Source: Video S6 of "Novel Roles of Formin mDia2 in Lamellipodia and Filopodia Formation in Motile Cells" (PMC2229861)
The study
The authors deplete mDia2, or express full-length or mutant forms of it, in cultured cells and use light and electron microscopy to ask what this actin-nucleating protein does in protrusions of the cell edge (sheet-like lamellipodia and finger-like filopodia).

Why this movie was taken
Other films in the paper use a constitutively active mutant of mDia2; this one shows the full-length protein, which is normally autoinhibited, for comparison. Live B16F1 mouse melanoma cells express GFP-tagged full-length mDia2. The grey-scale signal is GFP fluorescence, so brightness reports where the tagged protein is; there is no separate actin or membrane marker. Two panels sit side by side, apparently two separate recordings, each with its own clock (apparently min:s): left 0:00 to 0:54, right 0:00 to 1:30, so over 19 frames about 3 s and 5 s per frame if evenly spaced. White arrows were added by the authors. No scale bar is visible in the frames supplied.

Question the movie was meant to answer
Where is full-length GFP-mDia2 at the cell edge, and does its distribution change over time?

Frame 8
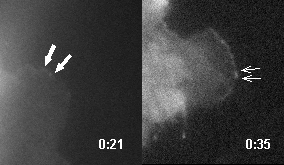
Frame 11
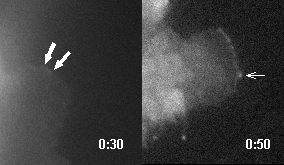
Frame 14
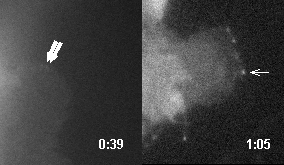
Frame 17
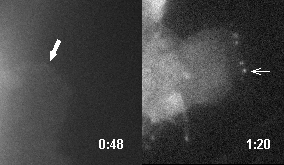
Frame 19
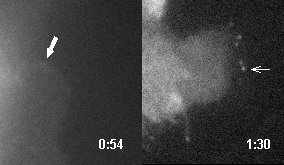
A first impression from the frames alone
MDia2 clusters hold their place ahead of a sheet that dims and draws back. Frames: at 1:05 the spots sit at or just beyond the rim. By 1:30 the visible sheet behind them has dimmed and its boundary has moved inward, leaving the dots apparently detached, with no resolved shafts. Cell body signal does not fall to match. Established: lamellipodia are built by Arp2/3 networks, and formins can stay on barbed ends of linear filaments. Inference: the edge may be switching from a broad sheet to formin-tipped bundles, with clusters persisting when the branched network between them thins or collapses. Filopodia would then be exposed by lamellipodial withdrawal rather than pushed out. Focus drift, or a sheet too thin to show in a cytosolic GFP signal, remains possible.

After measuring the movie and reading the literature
Formin dots stand ahead of a fading rim
In one of two cells, mDia2 spots first travel outward and then stop while the rim glow beside them fades and shifts a few pixels inward, leaving the spots ahead of the visible sheet; without a membrane marker it is unknown whether the real cell edge moved.

What decides this question, a marker for the true cell edge, is missing from the movie, so the proposed switch from sheet to formin-tipped bundles cannot be tested. What can be said concerns one of the two full-length cells shown.

In the right-hand cell the mDia2 line at the rim breaks into dots. The leading dot moves from x=237.2 in frame 9 to 244.1 in frame 16, then stops and ends at 243.0. The edge beside it, at 30 grey levels above background, goes from 233.4 in frame 14 to 229.9 in frame 19, so the gap reaches 13.1 px. The visible separation is real, and steady texture and position of the cell body make global focus drift unlikely.

The description needs narrowing. The sheet as a whole brightens, its total signal rising from 195k to 223k; only the outer band fades. The dots advanced before they stopped, and slid sideways. The retreat depends on the level chosen: at +15 the edge does not move in on either flank, and at +20 the lower edge jumps back out to about 241 in the last two frames with large errors. A shaft behind the dot is not resolved.

The left-hand cell speaks against a general rule. A dot forms there, but the nearby edge advances 7 to 9.5 px.

Video S7 has a phase-contrast edge, with the active mutant. One of four gaps tried withdraws cleanly, by about 10 px, between filopodia with visible shafts; the other three are noisy, mixed or flat. Withdrawal between mDia2-tipped filopodia can happen, but is not the rule. Supplementary Figure S5 shows the opposite danger: dots look detached in GFP while phase contrast shows a thin sheet still reaching them.

I therefore put real withdrawal of the rim at about 50% for this cell, and a thinned or invisible sheet still reaching the dots at about 40%.

The paper reports the condensation into filopodial tip dots, including for this movie, and infers rear actin loss for the active mutant. Figures 2, 6, 8, 9 and 13 and Supplement S5 were viewed; none shows the S6 withdrawal. Lamellipodia cycling around filopodia on this time scale are known, and endogenous mDia2 was not detected at B16-F1 edges in later work. Little is left as new: a measured but ambiguous separation in one cell.

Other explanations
1. True edge still at the dots; rim too thin to show in GFP (about 40%). For: +15 edge stays or moves out; in Figure S5, GFP dots look detached from the visible glow although phase shows the sheet reaching them. Against: +30 edge falls in both flanks and outer signal drops (x=233, rows 80-88: 29.5 to 18.9), so the rim at least thins; in S7 one gap truly withdraws.
2. Local lifting or ruffling of the rim (about 10%, can overlap with 1). For: inner sheet brightens, haze rises; Figure S5 legend has structures moving to the dorsal surface. Against: dots on that margin do not blur.
3. Loss of the mDia2 line alone (part of the effect; under 10% as sole cause). For: it contributes in the upper gap. Against: lower flank also changes.
4. Global focus drift, bleaching, stage drift (under 5%). Against: checks.
5. Arp2/3-to-formin switch as the cause: cannot be tested here.

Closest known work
PMC2229861 (source, opened) is nearest: same line-to-dot condensation at filopodial tips; rear actin loss for the active mutant. Left over: edge-versus-spot measurement in one full-length cell.
PMC4167701 (opened, passages): lamellipodia around filopodia protrude about 38 s (1.3 um) then retract about 28 s (1.2 um) in REF52 cells. Same geometry and time scale; marker is beta3-integrin, no formin in the passages read.
PMC5651867 (opened, passages): myosin X clusters by lateral movement at the edge, then tips filopodia; different protein.
PMC10047565 (opened, passages): endogenous mDia2 not detected at lamellipodia or microspike tips in B16-F1, so the overexpressed tag may not reflect native protein.
PMC7882613 (abstract only): Arp2/3 loss abolishes lamellipodia, raises filopodia and FMNL2/3.
What is left as new is small: one cell, no edge marker.

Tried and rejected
Global defocus, bleaching, drift: rejected. "Whole sheet dims": rejected, interior brightens. Spots static throughout: rejected, about 7 px advance first. Left full-length cell as a repeat: came out against. S7 as general support: 1 of 4 gaps only; gap A is non-monotonic and the S7 front rays (x=250, 300, 340) are too noisy to use; the left control edge moves out 3.5 px. First edge table contaminated by spot and arrow near x=243, replaced by a check. Automatic spot search in a check caught arrows in f4-f9, replaced by local fits. S8/S9 not counted as extra cells.

